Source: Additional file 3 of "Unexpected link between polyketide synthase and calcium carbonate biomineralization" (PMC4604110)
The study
The authors work on how the otoliths (calcium carbonate ear stones) of the medaka fish, Oryzias latipes, begin to form. They compare wild-type embryos with ha, a spontaneous mutant known for defective otolith formation, using live imaging, staining, electron microscopy and genetics.

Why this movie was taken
It is one of a pair of live recordings of the otic vesicle, the developing inner ear, at stage 25, one wild type and one ha. By its file number and caption this is the wild type, but the frames carry no label, so the genotype cannot be confirmed from the image. It is a single panel of unstained transmitted light in grey, with no fluorescent marker. It is a dorsal view of the left vesicle; the fluid filling the vesicle is called endolymph. Frames were recorded at 1 per second and played 5 times faster than real time; the file has 19 frames. No clock or scale bar is printed.

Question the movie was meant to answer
What is present inside the otic vesicle at this stage, where is it, and does any of it move?

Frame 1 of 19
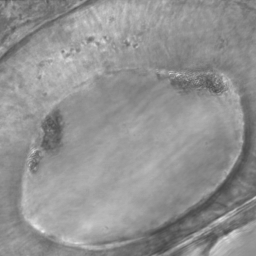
The otic vesicle is a closed epithelial sac that will become the inner ear, and it is in the early phase of building otoliths, with loose granular material gathered on its wall rather than compact stones. A tall epithelium with faint striations across its thickness, probably elongated cells seen side-on, lines one flank, likely the medial side facing the hindbrain, while the opposite wall is much thinner.

In fish generally, the epithelium secretes proteins and supplies calcium and bicarbonate to the endolymph, and precursor particles stick to tether cells, whose cilia hold them over the future sensory patches. The cells thereby confine calcium carbonate growth to a few sites. Comparing this vesicle with the *ha* mutant should show which part of that assembly fails.

Here, finely granular masses lie against the luminal surface near the two ends of the thicker wall: one elongated mass at one end, and a larger and a smaller patch at the other. The endolymph between them holds only a few faint specks, so most visible material in this focal plane is already at the wall. The granules are probably otolith precursors, but unstained contrast cannot show whether they are mineralized. The close-up shows no comparable mass along the thin wall. Whether the granules are held fast or jiggle cannot be judged from one frame.

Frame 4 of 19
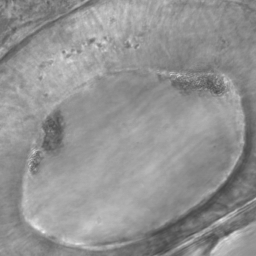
The vesicle holds its granular precursor material in place while fine particles remain suspended in the endolymph. Over about three seconds, the masses at both ends of the thick wall keep their outlines and their distance from the epithelium; their slight displacement is shared by the surrounding tissue, so the embryo shifted rather than the granules streaming along the wall. The grain inside the masses also stays as steady from second to second as the tissue around them. This supports attachment, probably to tether cilia or to a sticky matrix, neither of which is resolved here.

The endolymph behaves differently. The clearest particle, close to the thin wall on the side of the two patches, moves away from that wall and toward the patches' end in each of the three steps, about ten times as far as the tissue shifts. A second speck, off the thin wall nearer the elongated mass, fades and returns displaced, probably by crossing the focal plane. Steps in one shared direction hint at weak fluid flow, though three seconds are too few to rule out Brownian motion. No speck is seen joining a mass, so whether these are precursors still awaiting capture remains a guess.

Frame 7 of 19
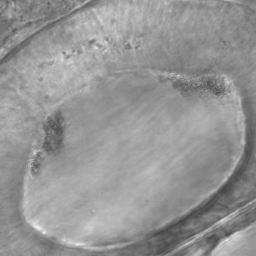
The endolymph is carrying loose particles while the precursor masses stay anchored. The speck off the thin wall nearer the elongated mass moves toward the end that holds this mass in three successive steps, covering about an eighth of the lumen's width. It moves much farther than the slight shift of the tissue and changes from a dark dot to a pale ring, probably because it also leaves the focal plane.

The particle nearer the two patches first moves sideways toward the elongated mass's end and then turns back toward the smaller patch's side, while its contrast changes from dark to a bright centre. Beneath this zigzag, it keeps moving away from the thin wall in every step. A third, fainter speck visible deeper in the lumen in the last two seconds also moves toward the thick wall. The shared component suggests a slow local current with random steps superimposed, but the sideways steps differ, so the fluid is not one rigid stream. Beating cilia or body movements could stir it; no beating is resolved. No particle reaches a mass, and the masses keep their shape and place, so this interval shows transport without visible capture.

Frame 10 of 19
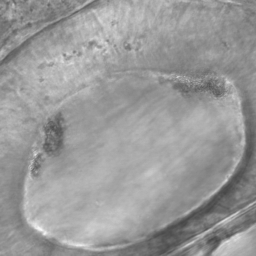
The endolymph keeps loose particles moving without delivering any visibly to the anchored masses. The particle that had turned back toward the smaller patch's side reverses sideways once more and then stops zigzagging, while continuing inward from the thin wall as in the previous seconds. Its steps shorten each second until it almost stops, and it blurs in the last. The tissue's slight shift does not account for this path.

The fainter speck deeper in the lumen, now a small ring, turns around and moves toward the thin wall, so by the second step the two approach each other from opposite directions; in the last second they lie too close to separate. Such opposed motion argues against a current that carries everything equally. A weak, uneven flow with Brownian steps fits better, but two short tracks cannot settle it. The particle nearer the elongated mass, last seen as a pale ring, is lost within a second or so, probably by leaving the focal plane.

The masses keep their places along the epithelium. Their fine texture changes only gradually, no faster than that of the surrounding tissue, so a slow focus change explains it and no jiggling of granules is detected between frames one second apart.

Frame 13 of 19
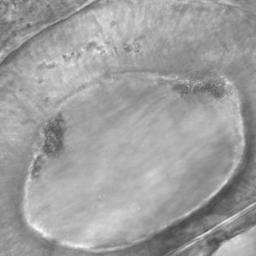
The endolymph keeps its few loose particles suspended, and none visibly reaches the anchored masses in these three seconds. The particle that had slowed continues inward by modest steps while its contrast changes, probably as it bobs through focus; it has now moved more than a fifth of the lumen's width away from the thin wall since the start. A small dark speck separates from it and steps toward the thin wall over two seconds, then shows only faintly nearer again. It is probably the one that had approached it, though the two could have been exchanged while they overlapped. The particles thus come close without visibly sticking together.

A thin, short dark streak now appears in the open endolymph between the vesicle centre and the thin wall, where nothing was visible a second earlier. It could be an elongated particle entering the focal plane or a small one moving during the exposure; one sighting cannot separate these.

The masses at both ends of the thick wall keep their relation to the epithelium, moving only with the tissue. A pale break becomes visible across the elongated mass while the focus slides through it, so a deeper or shallower level is probably coming into view rather than the mass splitting.

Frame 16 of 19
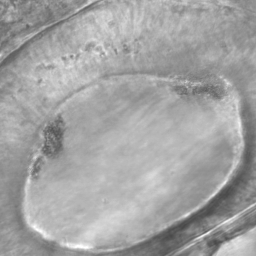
The endolymph still holds its particles in suspension, and none is visibly captured while the masses stay anchored. The thin streak proves to be a persistent, moving particle: it becomes a compact dark dot, drifts toward the thin wall for two seconds, then apparently turns back inward by more than the tissue shift while fading to a pale, blurred spot. Its changing outline fits focus changes, motion during exposure or tumbling, which cannot be separated here.

The slower particle on the patches' side makes one last small step inward, then steps toward the end holding the elongated mass and nearly stops, so its long inward drift has ended. The two particles make roughly similar steps for one second and differ in the next, so steady bulk flow is unlikely; Brownian motion with weak, changing local flow explains more.

The masses again shift only with the epithelium, which supports firm attachment. On the thin wall, near the end with the two patches, a fine hair-like projection into the lumen sharpens as the focus changes. It is probably a cilium; in zebrafish, the cells lining the otic vesicle each bear one (PMC3555896). No cilia are resolved within the masses.

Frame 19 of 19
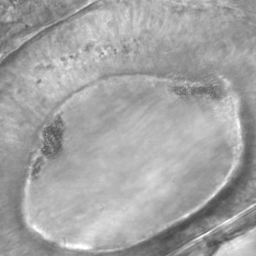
The endolymph continues to move its loose particles independently of the anchored masses. In the first second, the particle on the patches' side and the one closer to the vesicle centre both step toward the thin wall, much farther than the tissue shifts. The first then moves mainly sideways and almost stops, while the second takes one more similar step before it too nearly halts. The shared first step hints at brief local stirring, but two particles could coincide by chance, and the later mismatch still argues against steady bulk flow. The first particle had earlier moved inward for about 13 seconds, nearly a quarter of the lumen's width, and now gives part of that distance back. Brownian steps alone explain such a sustained course poorly; a slow, changing local flow probably adds to them.

The hair-like projection on the thin wall keeps its place and shape without visible beating. At one frame per second, fast beating could be missed, but an immotile cilium is plausible: in zebrafish most otic vesicle cilia do not beat (PMC3555896).

The masses keep contact with the same regions of epithelium, apart from focus-related changes in their appearance. Over the whole 18 seconds, the vesicle thus separates wall-held granular material from sparse, mobile particles, with no visible capture. Tethering is the likely explanation for the masses; their mineral content and the particles' fate remain unknown here.

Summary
The otic vesicle secretes and encloses the endolymph, and in fish generally its cells hold otolith precursors over future sensory patches, so calcium carbonate grows at only a few sites. Here, from 0 s, granular masses lie against the thicker, probably medial epithelium: one elongated mass near one end, and a larger and a smaller patch near the other. Over 18 s they move mainly with the tissue, and their grain is as steady from second to second as the tissue's, which suggests firm tethering by cilia or matrix, neither of them resolved there. Meanwhile a few particles move through the endolymph. One near the thin wall zigzags inward from 0 to about 13 s, covering nearly a quarter of the lumen's width, then gives part of this back. Another travels toward the elongated mass's end between 3 and 6 s and is then lost; a fainter one meets the first at about 8 to 10 s, and a speck separates from it again. At 12 s a streak appears, which becomes a dot and drifts; between 15 and 16 s both remaining clear particles step toward the thin wall, then slow. Brownian steps with a weak, changing local flow probably explain this; Brownian motion alone fits the long inward course poorly. No particle visibly joins a mass, and no compact otolith forms.

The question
The movie answers the question partly. The vesicle contains granular masses at the two ends of the thick wall (frames 1 to 19) and sparse particles in the endolymph, mostly toward the thin wall. The masses stay in place, whereas the particles move farther than the tissue does (frames 1 to 19). No jiggling inside the masses is detected between successive frames; faster motion would be missed, and focus drift slowly changes their texture. Composition, mineralization, the tethers and the force moving the particles are not shown. One focal plane may miss other material. The companion recording, captioned as *ha*, shows no comparable masses and more mobile specks in its focal plane, which fits a failure to build wall-held material, but one vesicle of each cannot establish what the mutation changes.

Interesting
1. A row of dark granules lies within the thick tissue, parallel to the lumen, in every frame. They could be lipid droplets, dying-cell debris or secretory stores. Their presence is clear, but their identity and exact layer are unknown. Lipid, cell-death and membrane dyes, or electron microscopy, would separate these.

2. By frame 13 a pale break divides the elongated mass, and by frame 16 pale granular texture shows along the adjacent end wall. The mass may consist of separately held clusters that later fuse, and material may spread beyond it. Confidence is low, since the focus drifted. Fast z-stacks with a calcium dye and labelled tether cilia, followed to later stages, would test this.

3. A fine hair-like projection stands on the luminal face of the thin wall from about frame 14 to 19, near the end with the two patches, and neither moves along the wall nor visibly beats. It is probably a cilium, since in zebrafish the lining cells are monociliated and most of their cilia immotile (PMC3555896). Confidence is moderate; it appears because the focus changed, and one frame per second cannot exclude fast beating. Acetylated tubulin staining and high-speed imaging would test this.

